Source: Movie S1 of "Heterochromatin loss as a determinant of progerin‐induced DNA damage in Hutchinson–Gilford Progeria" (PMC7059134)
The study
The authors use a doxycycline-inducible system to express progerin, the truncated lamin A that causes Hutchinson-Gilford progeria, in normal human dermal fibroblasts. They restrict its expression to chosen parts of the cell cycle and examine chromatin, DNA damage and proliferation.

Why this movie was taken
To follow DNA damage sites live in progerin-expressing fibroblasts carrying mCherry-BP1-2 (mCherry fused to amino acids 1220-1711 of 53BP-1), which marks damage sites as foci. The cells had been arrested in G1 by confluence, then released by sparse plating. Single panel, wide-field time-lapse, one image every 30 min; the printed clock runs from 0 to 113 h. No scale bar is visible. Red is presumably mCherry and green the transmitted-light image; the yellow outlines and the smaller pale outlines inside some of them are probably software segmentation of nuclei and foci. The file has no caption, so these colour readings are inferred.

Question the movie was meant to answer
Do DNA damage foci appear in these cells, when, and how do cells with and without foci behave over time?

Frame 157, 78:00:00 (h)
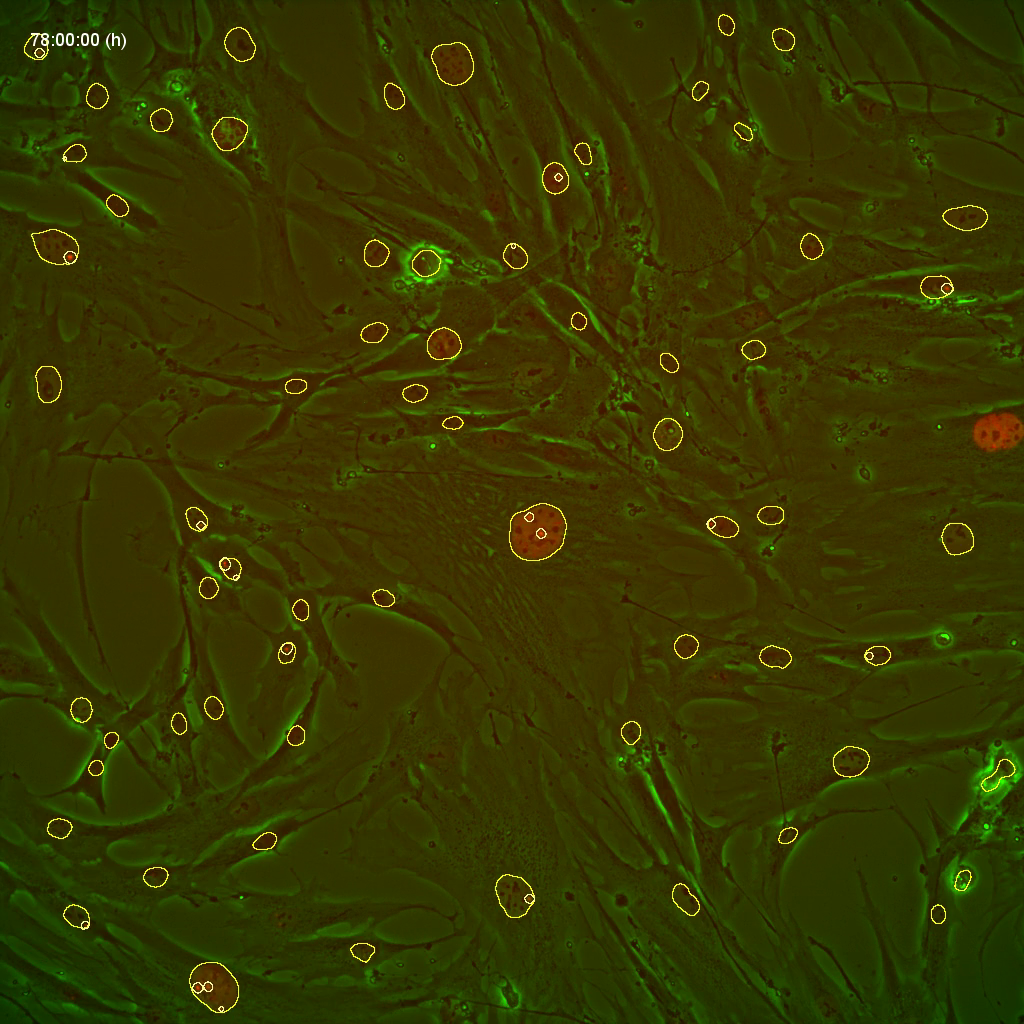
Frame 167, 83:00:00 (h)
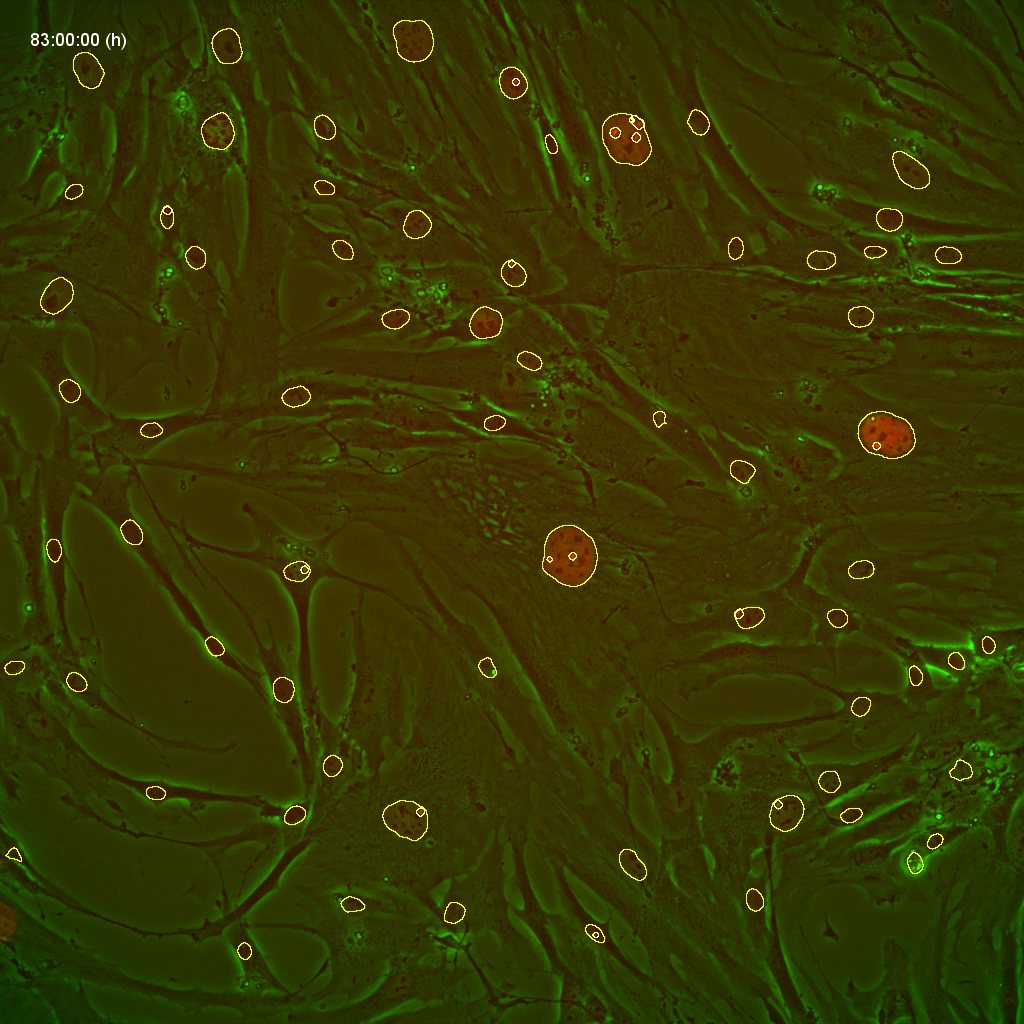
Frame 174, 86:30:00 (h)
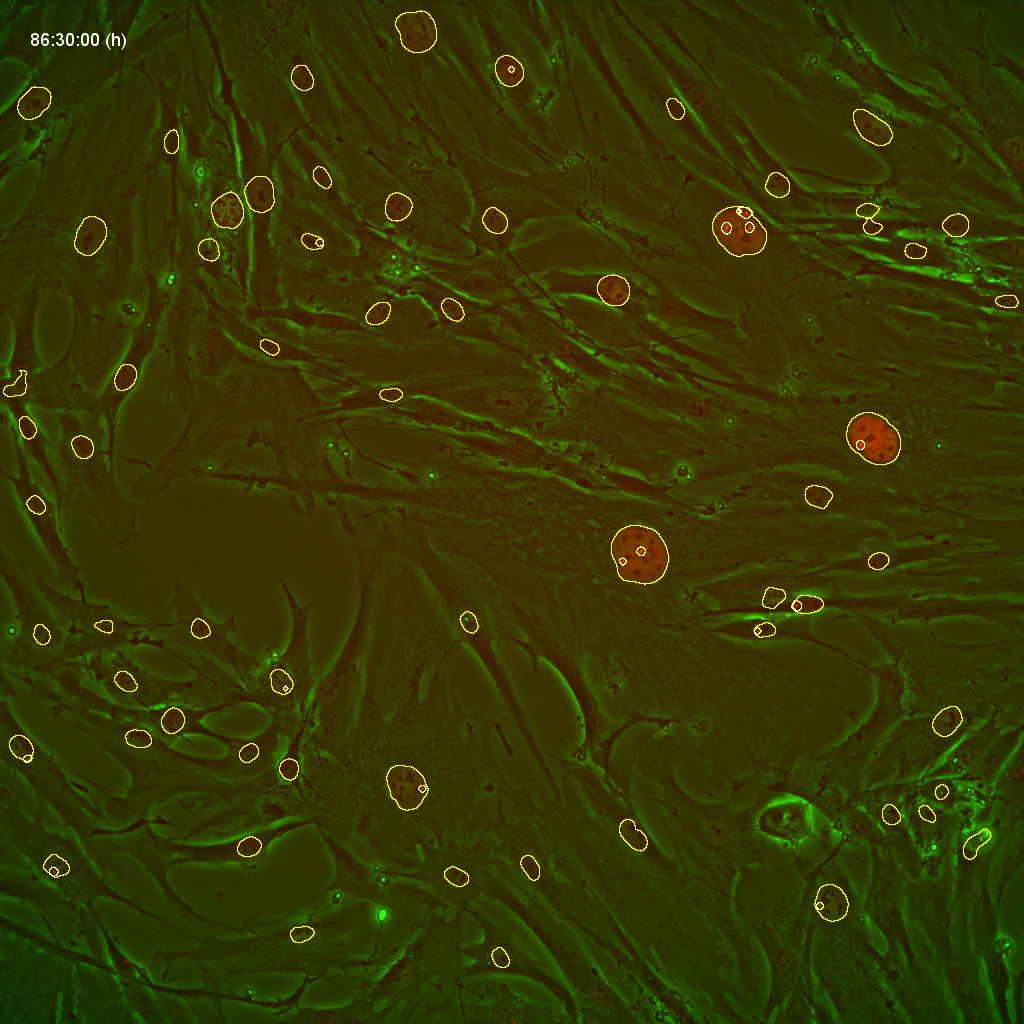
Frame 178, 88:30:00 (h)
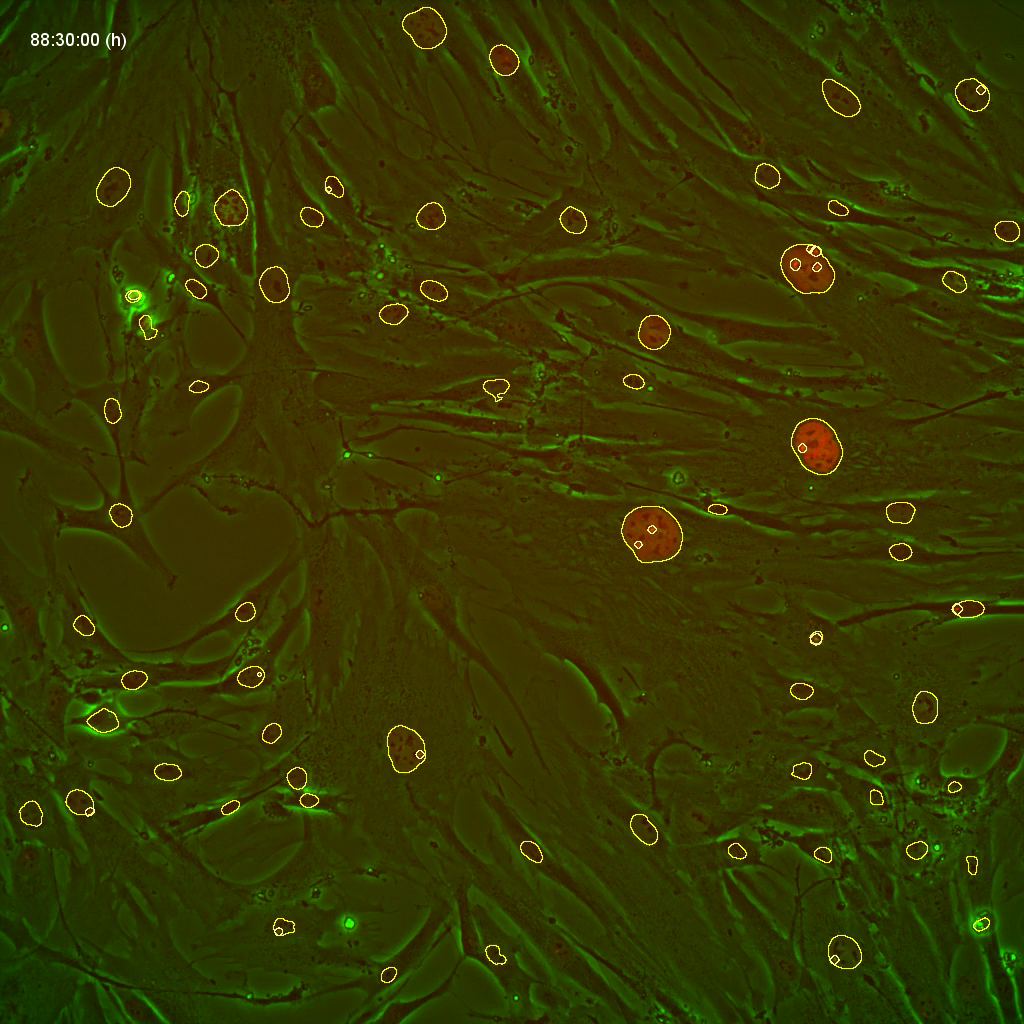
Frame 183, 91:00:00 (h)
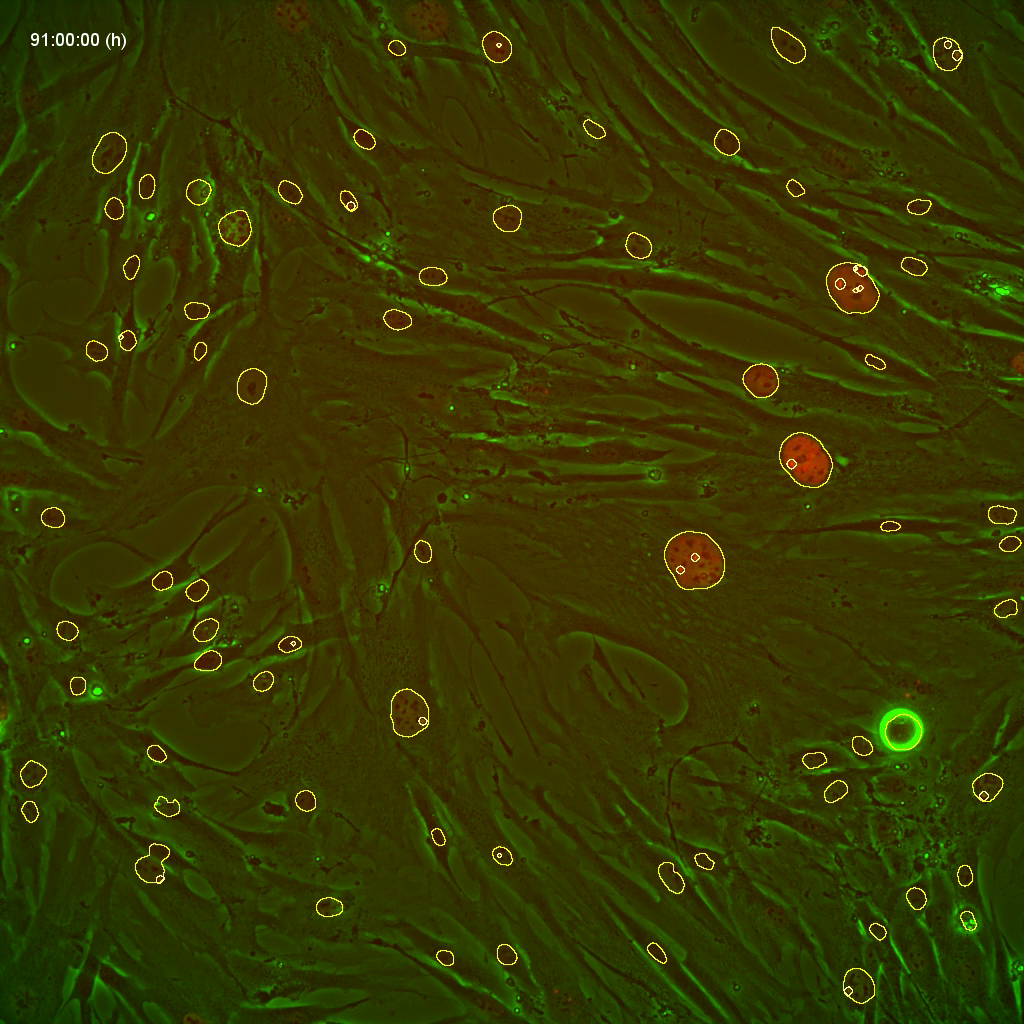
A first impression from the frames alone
A reporter-rich cell without lasting foci also appears not to divide. Seen: this cell has readily visible reporter and no lasting marked focus, and is undivided from about 88 h, where it is securely followed, to 113 h. Its path can probably be extended back to about 71 h, giving about 40 h without division. It crosses much of the field and stops near 96 h. Inference: absence of division among strong expressers may track high reporter, high progerin or an earlier arrest rather than visible foci. It is an internal counterexample to both 'bright reporter creates marks' and 'no foci means cycling'.

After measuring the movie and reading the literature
One undivided bright cell proves little
One fibroblast went 45 hours without dividing as its damage reporter brightened, but it probably carried one faint recurring focus, few neighbours divided either, and one equally bright cell did divide earlier in the same movie.

The limits come first. This is one cell in one movie, with no control movie and no marker of cell-cycle state, so arrest and its cause cannot be tested.

What is seen is sound. The cell enters from the left at 67 h and is linked in all 92 frames from 67.5 h to the end without dividing. It crosses the field and slows near 93-97 h.

Two parts of the description change. The reporter is not steady: it rises 2.6-fold while the nucleus grows, so the cell begins only modestly bright. Several other undivided cells also brighten, one while moving the opposite way, although the daughter of a dividing cell dims instead. And the cell is probably not focus-free. Its seven software marks all sit at one place beside a nucleolus. In the 82 aligned frames without a mark, and with that place hidden from the alignment, the brightest spot is still there in 49; ten control places score 0 to 5. The test fails in one block, frames 203-212, and a fixed bright texture could imitate a weak focus.

The interpretation, that high reporter may track with failure to divide, is not supported, but nor is a weak tendency excluded. Of about eight separate bright nuclei, one was seen to divide: as bright as this cell ever becomes and twice as large, it rounds at 43 h and leaves two bright daughters. That rules out an absolute block. About seven were not seen to divide, yet over their 159 nucleus-hours the late background rate predicts only about one mitosis, so the movie cannot show a deficit. For the same reason this cell's failure to divide is uninformative: an average nucleus had roughly a 60-80% chance of the same. Reporter comes from a separate construct and does not measure progerin.

The simplest account is a slow or resting fibroblast in a crowded dish, gathering stable protein, with one weak recurrent spot. Senescent nuclei gain protein, and single 53BP1 foci accompany long G1 or arrest. The source paper says that cells with multiple foci stop dividing. Its figures already show that most progerin cells lack 53BP1 foci at 48-96 h and that about 80% of cells are in G1 at 72 h, so such a cell contradicts nothing.

The 43 h division of a marked nucleus is the more useful observation, but its marks vanish one frame before rounding and could be condensing chromatin; the paper's pH3 data favour that.

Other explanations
(a) High reporter, or high progerin read through it, prevents division (about 10%). COUNT: nuclei with red of at least 50 and area over 600 px formed 12 tracklets over 159 nucleus-hours, about 8 separate interphase cells by my grouping. One of these about 8 was seen to divide: red 55-65, area about 2,200 px, two marks in frames 84-85, none in 86, rounding at 87, daughters 58 and 61 at frame 90. This disproves an absolute block. It does NOT disprove a tendency: about 7 of 8 were not seen to divide. At the pooled rate of about 0.005/h only about 0.8 mitoses would be expected, so one seen shows no deficit and has no power. At red of at least 23 and area over 600 px (455 nucleus-hours) my list contains 2 clear mitoses (frames 58 and 87) against about 2.4 expected at the late rate; early rates were higher, so some deficit cannot be excluded. A third nucleus, red about 24 but area about 500 px, divided at frame 109. mCherry is a separate construct and does not measure progerin.

(b) Arrest with the weak focus, the paper's own kind of cell (about 20%). FOR: nuclear growth, recurrent spot. AGAINST: one weak spot only.

(c) Arrest before replication without damage (about 15%). FOR: few foci; most fibroblasts in the paper are in G1 at 72 h. AGAINST: history before 67.5 h unseen; nucleus grew about 1.4x.

(d) Tracking error or missed division (under 3%).

(e) Illumination or display scaling causes the brightening (under 5%).

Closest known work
Nearest: PMC7059134 (opened, source). Same cells and reporter; reports that foci-positive cells stop dividing and plots large focus-free, G1 and Ki67-negative fractions. Left as new: only that one tracked cell joins low marking, brightening and no division.
PMC5364389 (opened, Barr 2017): live 53BP1 imaging; G1 cells with a focus have longer G1, and inherited damage drives p21-dependent arrest. Same kind of single-focus slow cell; RPE1, no progerin.
PMC4565980 (opened, same group, 2015): progerin slows growth and raises 53BP1 foci with dose, above a threshold; population data, no tracking.
PMC3229972 (opened, De Cecco 2011): senescent fibroblast nuclei hold about 1.9x more protein; fixed cells, total protein, not a reporter.
PMC4479605 and PMC10280147: search abstracts only.

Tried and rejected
Forward tracking that swapped cells at frame 150. Loose peak tracking, unreliable before frame 170. Link to a daughter of the frame 129 mitosis that left the field at frame 134: incoming nucleus is larger and at a different height. Duplicate or spliced frames: none flagged. Mitosis detector includes debris and misses edges. Automatic traces of the second foci cell before frame 165 and of cells r96 and t735 contain swaps. Tracklets of bright nuclei break and may join different cells, so "about 8 cells" is approximate.

